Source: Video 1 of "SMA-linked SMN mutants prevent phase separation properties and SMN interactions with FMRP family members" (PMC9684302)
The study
The authors look for proteins that associate with survival motor neuron (SMN), the protein lost or mutated in spinal muscular atrophy, and examine how purified SMN behaves in vitro, with and without RNA.

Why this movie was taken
It belongs to the in vitro part of the work. No cells are filmed. Recombinant wild-type human SMN (rSMN), made in bacteria, was labelled with the dye Cy3. According to the methods, droplet formation is induced by concentrating the protein to about 90 µM and storing it at 4°C; the protein is then mixed with total RNA from HEK293T cells on a glass slide. RNA here is 0.1 µg/µl. The single greyscale panel shows Cy3, so bright means labelled SMN; RNA is not shown separately. Pictures were taken 60 s apart. The file has 18 frames but only about 6 distinct pictures, so many frames repeat. No clock or scale bar is visible in the supplied frames; the exact objective for this movie is not stated (methods: 20X or 40X).

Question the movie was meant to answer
How is Cy3-SMN distributed within the droplets in the presence of RNA, and does their appearance change over time?

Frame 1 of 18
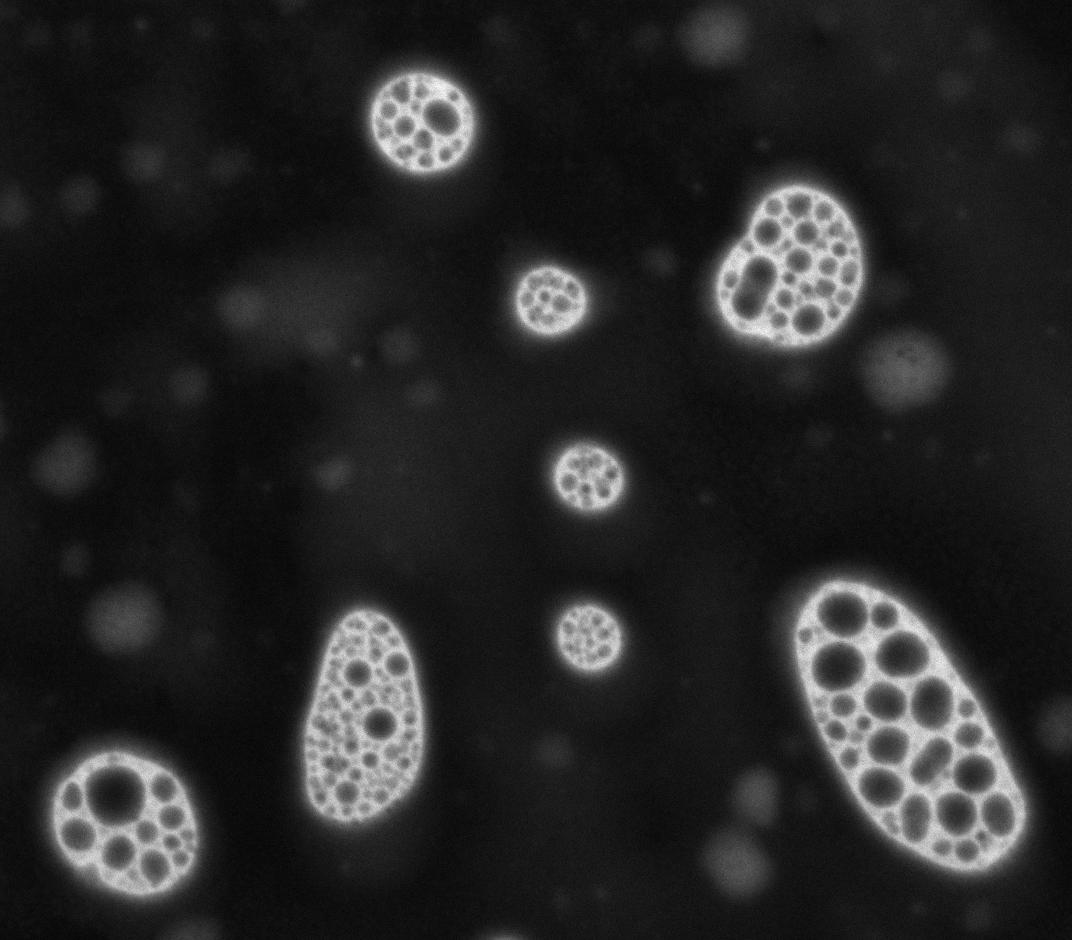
The system here is a protein condensate with no cell around it: purified human SMN that has separated into a protein-rich phase and a dilute surrounding solution, now mixed with total cellular RNA. In cells, SMN self-associates through its C-terminal YG box, binds RNA, and works with the Gemin proteins to load Sm rings onto spliceosomal snRNAs, concentrating in Cajal bodies and gems. Bacterially made SMN lacks those partners, so the experiment asks what SMN and RNA do by themselves, and whether the droplets change over minutes.

Already, SMN is not spread evenly inside the droplets. Cy3-SMN forms a bright continuous network and outer rim around many rounded, SMN-poor vacuoles. These could hold dilute buffer or RNA-rich liquid; RNA is unlabelled, so the movie cannot distinguish them. RNA may cause them: in prion protein–α-synuclein condensates, RNA above a threshold gives hollow droplets, which the authors attribute partly to charge inversion [PMC8894376]. But dilution on mixing, or warming from 4°C, could also make droplets shed an inner dilute phase, and no RNA-free control is shown here.

The smooth, round vacuoles suggest a fluid SMN phase. Elongated vacuoles in the largest droplet and in the notched one look like merging pairs, and the notch may mark two droplets that joined. The stretched droplets have not rounded up, perhaps because the material is viscous or clings to the glass.

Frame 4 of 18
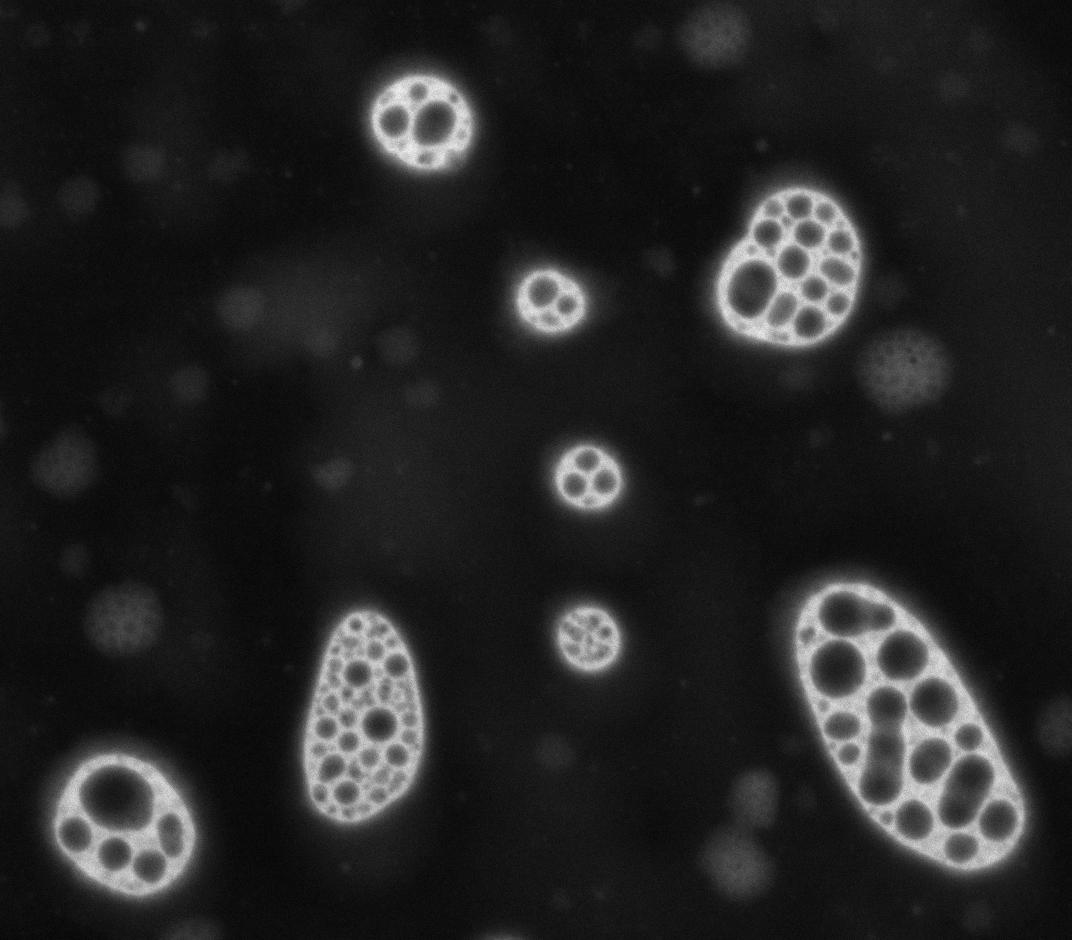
The SMN network is coarsening from within: vacuoles are fusing, so each droplet now holds fewer, larger ones. In the largest droplet, several neighbours have become a chain, a dumbbell and a large vacuole with a small one joined to it, with greyer bands at some junctions where SMN probably still lies above or below the opening. Two small droplets have gone from many fine pockets to about three or four main ones.

Merging reduces costly interface between the phases. The elongated vacuole in the notched droplet has rounded up, supporting the earlier reading that it was a merging pair and that SMN flows like a liquid over probably about a minute. Some tiny vacuoles may instead have dissolved into larger ones, and some may empty outward: the uppermost droplet has a fresh dent with faint SMN signal in it where small vacuoles lay under the rim.

The droplets mostly keep their outer shapes, which favours clinging to the glass over viscosity alone, but they contract slightly, by about 2% in area in the three largest and up to a tenth in the smaller ones. Coarsening is uneven: the teardrop-shaped droplet and the lowest small one remain finely divided.

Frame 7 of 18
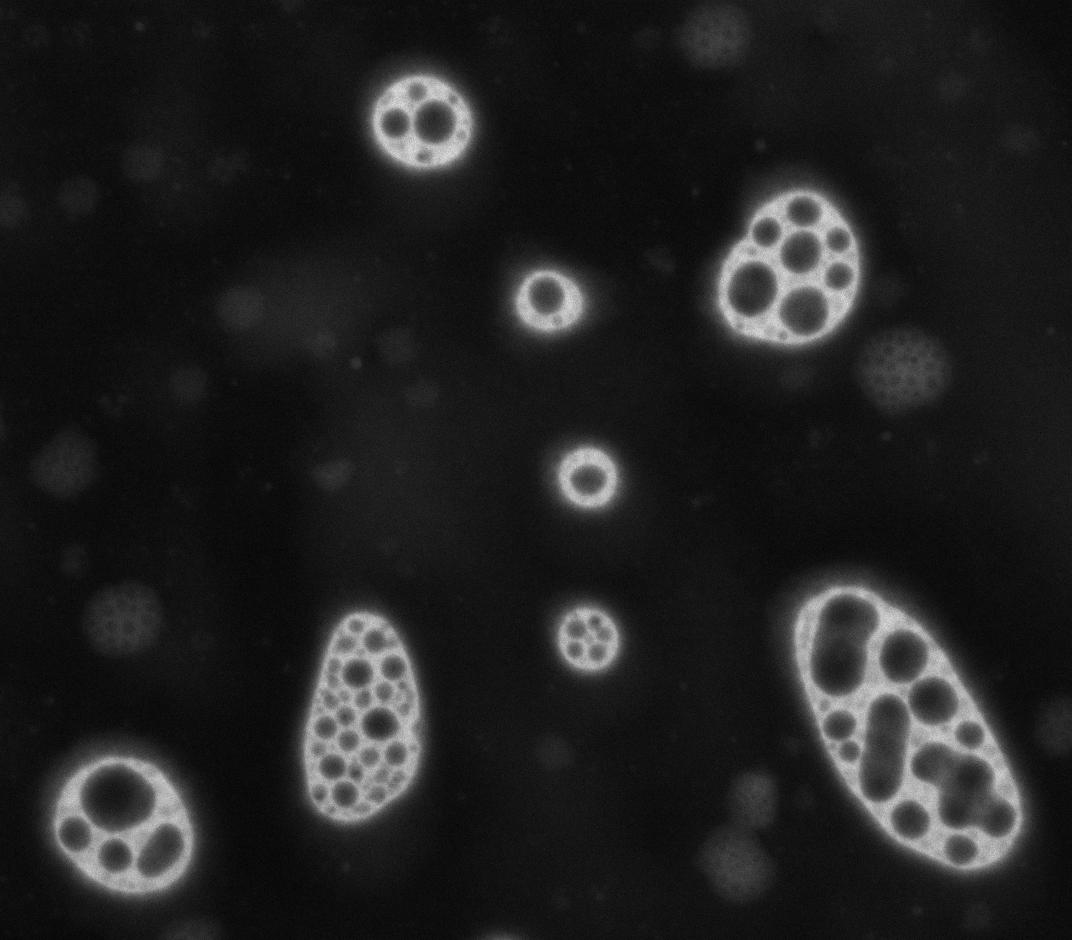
SMN keeps flowing out from between its vacuoles, and the droplets are simplifying toward hollow shells. The middle small droplet has replaced its three main vacuoles with one, enclosed by a thick SMN rim. Pooling three similar spheres should widen the vacuole about 1.4-fold, close to the roughly 1.5-fold seen, so the rim can widen without gaining SMN. The small droplet above it now has one large vacuole and a tiny remnant, and the notched droplet has about half its former number.

In the largest droplet, the earlier chain has smoothed into a single elongated vacuole while new neighbours join into a branched cluster. SMN therefore relaxes locally within about a minute, and the uppermost droplet's dent has closed into a smooth rim, so its outer surface flows too. The biggest merged vacuoles have not rounded up, as expected if larger shapes relax more slowly or are confined by droplet walls and glass.

The lowest small droplet has begun to catch up, with about five distinct vacuoles. The teardrop lags, losing some fine pockets, perhaps because it started coarsening later or its SMN is more viscous.

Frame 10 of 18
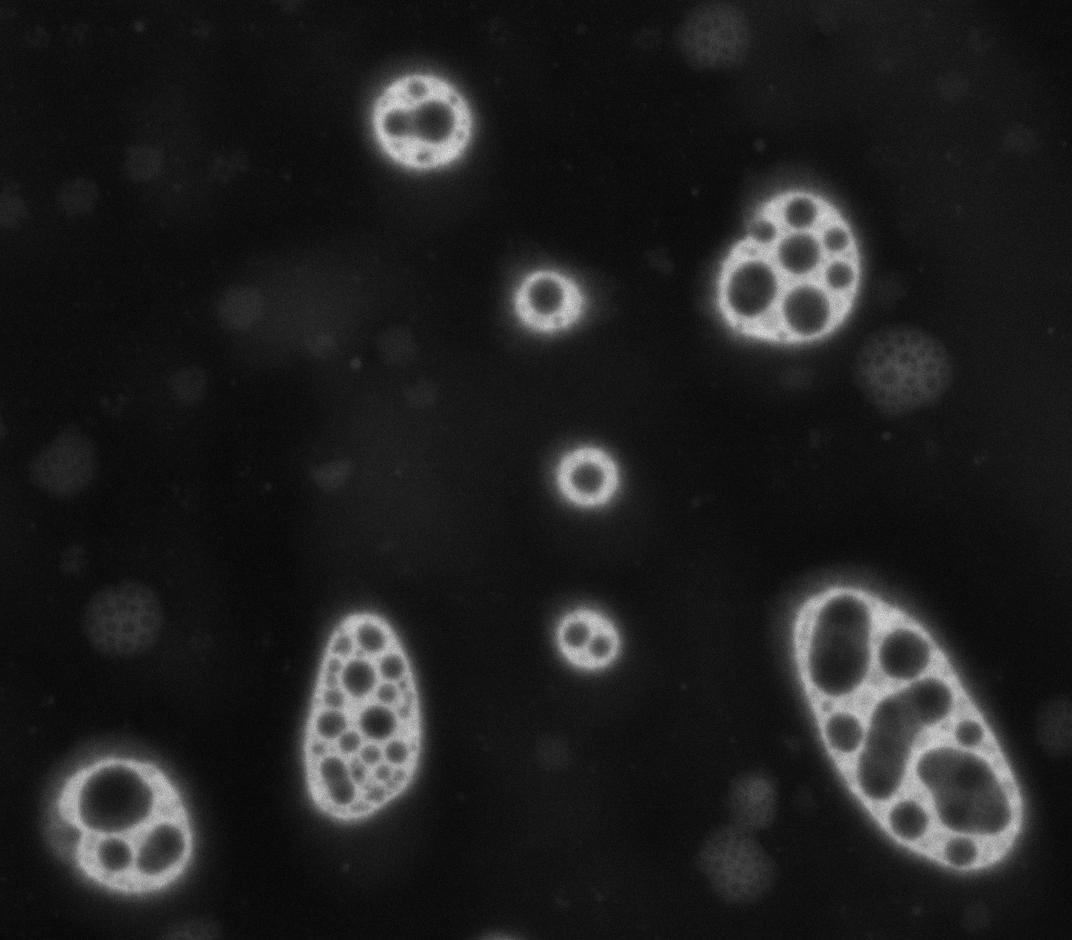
SMN's coarsening now clearly includes venting to the outside. In the notched droplet, the vacuole beside the notch is caught open: its outer SMN wall is broken and its lumen meets the solution through a gap with faint SMN signal. In the lower-left droplet, the vacuole pressed against the rim has disappeared, leaving an indentation with similar faint signal beyond it. There too the thin SMN wall probably ruptured and the pocket's contents escaped, with a residual film or out-of-focus SMN left behind. Vacuoles can thus be lost as well as merged, and their liquid probably mixes with the surrounding solution, though this does not reveal whether it carries RNA. DNA droplets vent in a comparable way when vacuoles reach the surface [PMC10275875].

Internal fusion continues. In the largest droplet, the branched cluster has become one broad vacuole, while the elongated vacuole has captured a round neighbour and now bends toward it. The uppermost droplet's two main vacuoles form a dumbbell, and the lowest small droplet has gone from about five to two.

The teardrop is coarsening too, favouring a delay over arrest. The single-vacuole middle droplet barely changes, as expected once no partners remain to merge.

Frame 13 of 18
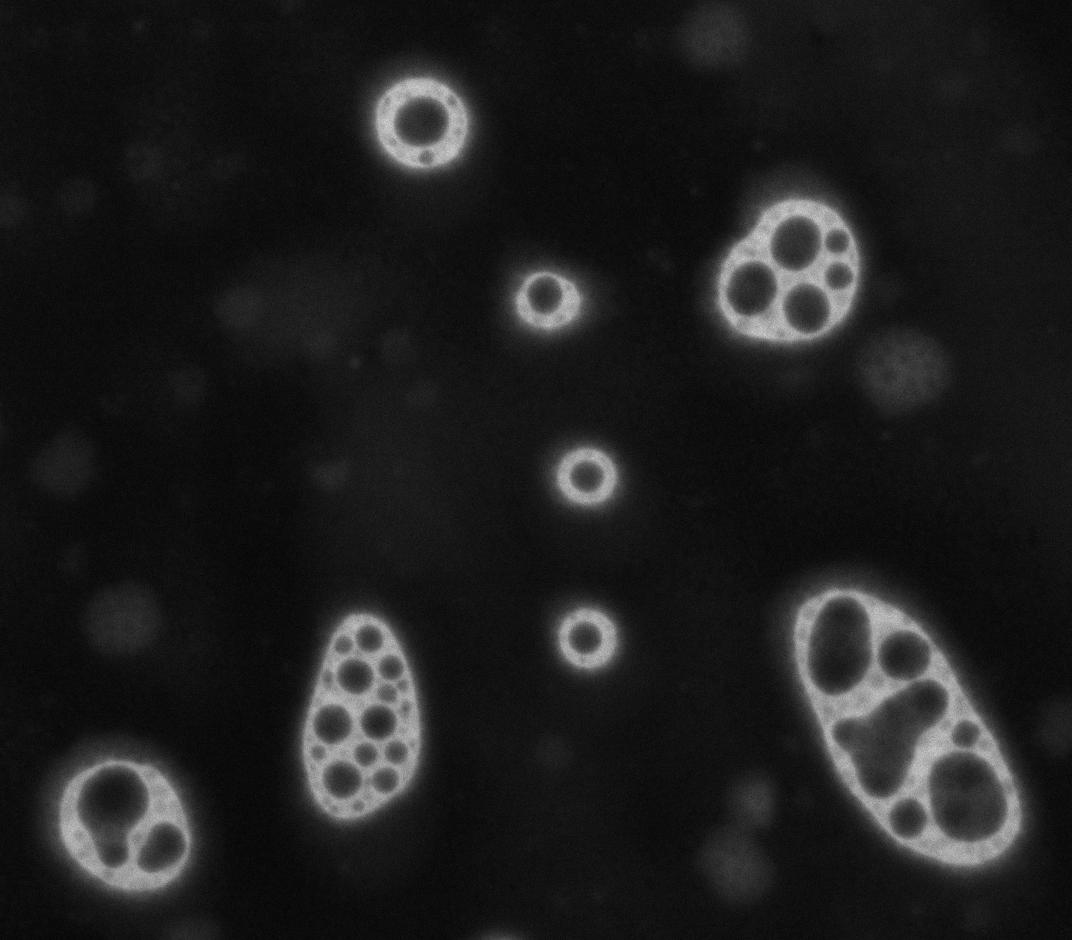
SMN's outer surface heals as its interior coarsens. The lower-left droplet's indentation has filled into a smooth, continuous SMN rim and the faint material in it is gone, as expected if a vented pocket was followed by surface tension pulling fluid SMN across the gap. The notched droplet's open vacuole has likewise been replaced by continuous SMN. Contact with the glass therefore doesn't freeze the whole outline. Inside, the lower-left droplet's large vacuole has opened into the small one below, and the notched droplet's central vacuole has enlarged as its upper neighbour disappeared, probably by fusion.

Elsewhere, the uppermost droplet's dumbbell has become one rounded vacuole, and the lowest small droplet's two vacuoles have become one. In the largest droplet, the bent vacuole has joined another neighbour into a three-lobed shape. The broad vacuole has rounded into an oval as its small neighbour toward the droplet's end disappeared, by fusion or venting. Even large pockets can thus relax, though the elongated one at the other end hasn't, pointing to confinement there.

The teardrop now has fewer, larger vacuoles. The middle single-vacuole shell barely changes, but in the upper small droplet the thin SMN wall over the off-centre vacuole has become about a quarter thinner.

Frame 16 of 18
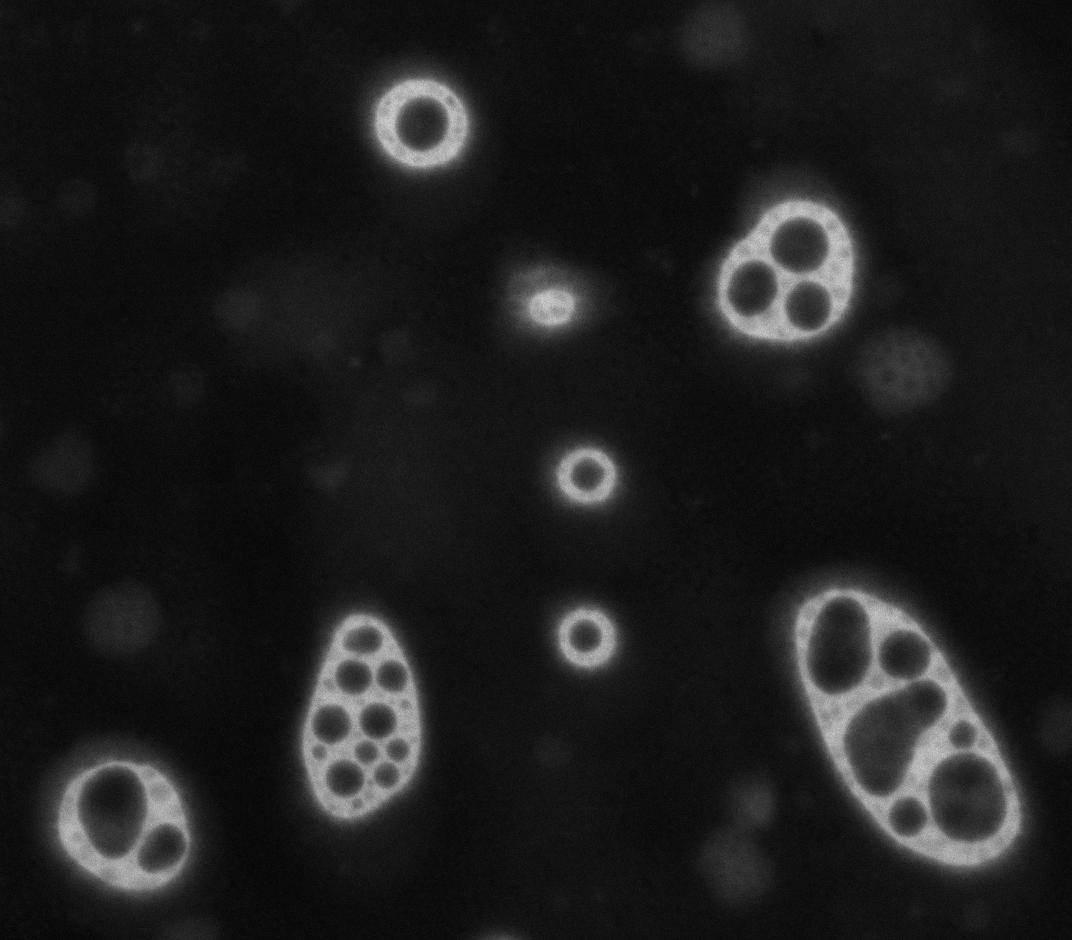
SMN has lost a whole vacuole from one droplet, strengthening the venting interpretation. The upper small droplet, whose single vacuole sat off-centre beneath a thin wall, has collapsed into a compact SMN body with nearly 40% less area, with diffuse SMN signal on the side where that wall had been. The wall probably ruptured and surface tension drew the remaining SMN together; the haze may be a residual film or out-of-focus protein. SMN signal in and around the droplet falls only about 6%, so the protein is mostly redistributed, not lost. Having no fusion partners left therefore does not make a shell stable. The shells with centred vacuoles and thick rims persist, so wall thickness may matter, but it cannot be the whole cause: vacuoles in the lower-left droplet persist under equally thin walls.

In the notched droplet, five main vacuoles have become three. The top one has grown by roughly the volume of the two lost, favouring fusion, though the rim beside them has flattened, so some venting is possible.

SMN still flows: the lower-left bilobed vacuole is now a smooth oval, and the largest droplet's three-lobed one is bean-shaped. The teardrop keeps coarsening, while the largest droplet's elongated end vacuole stays unrounded.

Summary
Purified SMN forms a liquid-like protein-rich phase without a cell or its Gemin partners, and with RNA present it encloses many SMN-poor vacuoles. Taking the six distinct pictures as 60 s apart, the movie covers roughly 5 minutes.

At 0 min, SMN is a fine network around many round vacuoles. By about 1–2 min, vacuoles fuse and SMN drains from between them; a dent opens and closes in the uppermost droplet's rim, and two small droplets are left with one main vacuole each. At about 3 min, a rim vacuole in the notched droplet is caught open to the solution and one in the lower-left droplet has vanished, leaving an indentation; SMN has closed both by 4 min, supporting venting and healing. By 4 min, two more droplets have one main vacuole. At about 5 min, the upper small droplet loses its vacuole and collapses into a compact SMN body.

Interfacial tension probably drives this coarsening, since fewer, larger vacuoles have less interface. The outlines mostly keep their shape, probably because glass contact constrains them, but they contract: by about 6–8% in area in the largest and teardrop-shaped droplets and 15–25% in the others that keep vacuoles. These two droplets remain multi-vacuolated, as do the notched and lower-left ones.

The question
Cy3-SMN is unevenly distributed within the droplets: it fills a continuous phase and outer rim and is low inside rounded vacuoles (frame 1). This appearance changes strongly. Many small vacuoles become fewer, larger ones (frames 4–16), several droplets become single-vacuole shells (frames 7–16), and some vacuoles vent, most directly in frame 10 and probably in frames 4 and 16.

The movie answers both parts clearly as description. It answers only partly why: there is no RNA-free control here, so it cannot show that RNA causes the vacuoles. RNA is unlabelled, so it cannot show whether they contain RNA or dilute solution. One field cannot establish how typical the rates are.

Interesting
1. Droplets contract mainly while their vacuoles merge, not once they are shells. The middle small droplet is about one-seventh narrower at the end, but most of that came before frame 7; afterwards it narrows only about 3% while its vacuole keeps its width. SMN may be rounding up away from the glass, or small vacuoles may be losing liquid; the focus also shifts, most clearly between frames 10 and 13. Confidence in the cause is low; z-stacks and a fluorescent tracer in the solution would test it.

2. Coarsening is not synchronous. The teardrop keeps many vacuoles while small droplets finish. A blurred droplet beside the notched one also looks finely divided at frame 10, though its focus is too poor to follow. RNA exposure, glass contact or SMN viscosity may differ. The lag is clear in the teardrop, its cause unknown; labelled RNA, passivated glass and FRAP would separate these.

3. Vacuoles vent where they lie near the droplet surface, and one shell's wall thinned by about a quarter in the minute before it collapsed. Yet lower-left vacuoles persist under equally thin walls, so thinness may be needed but is not enough. Confidence is moderate, from about four events; faster three-dimensional imaging of many droplets could relate wall thickness to rupture.

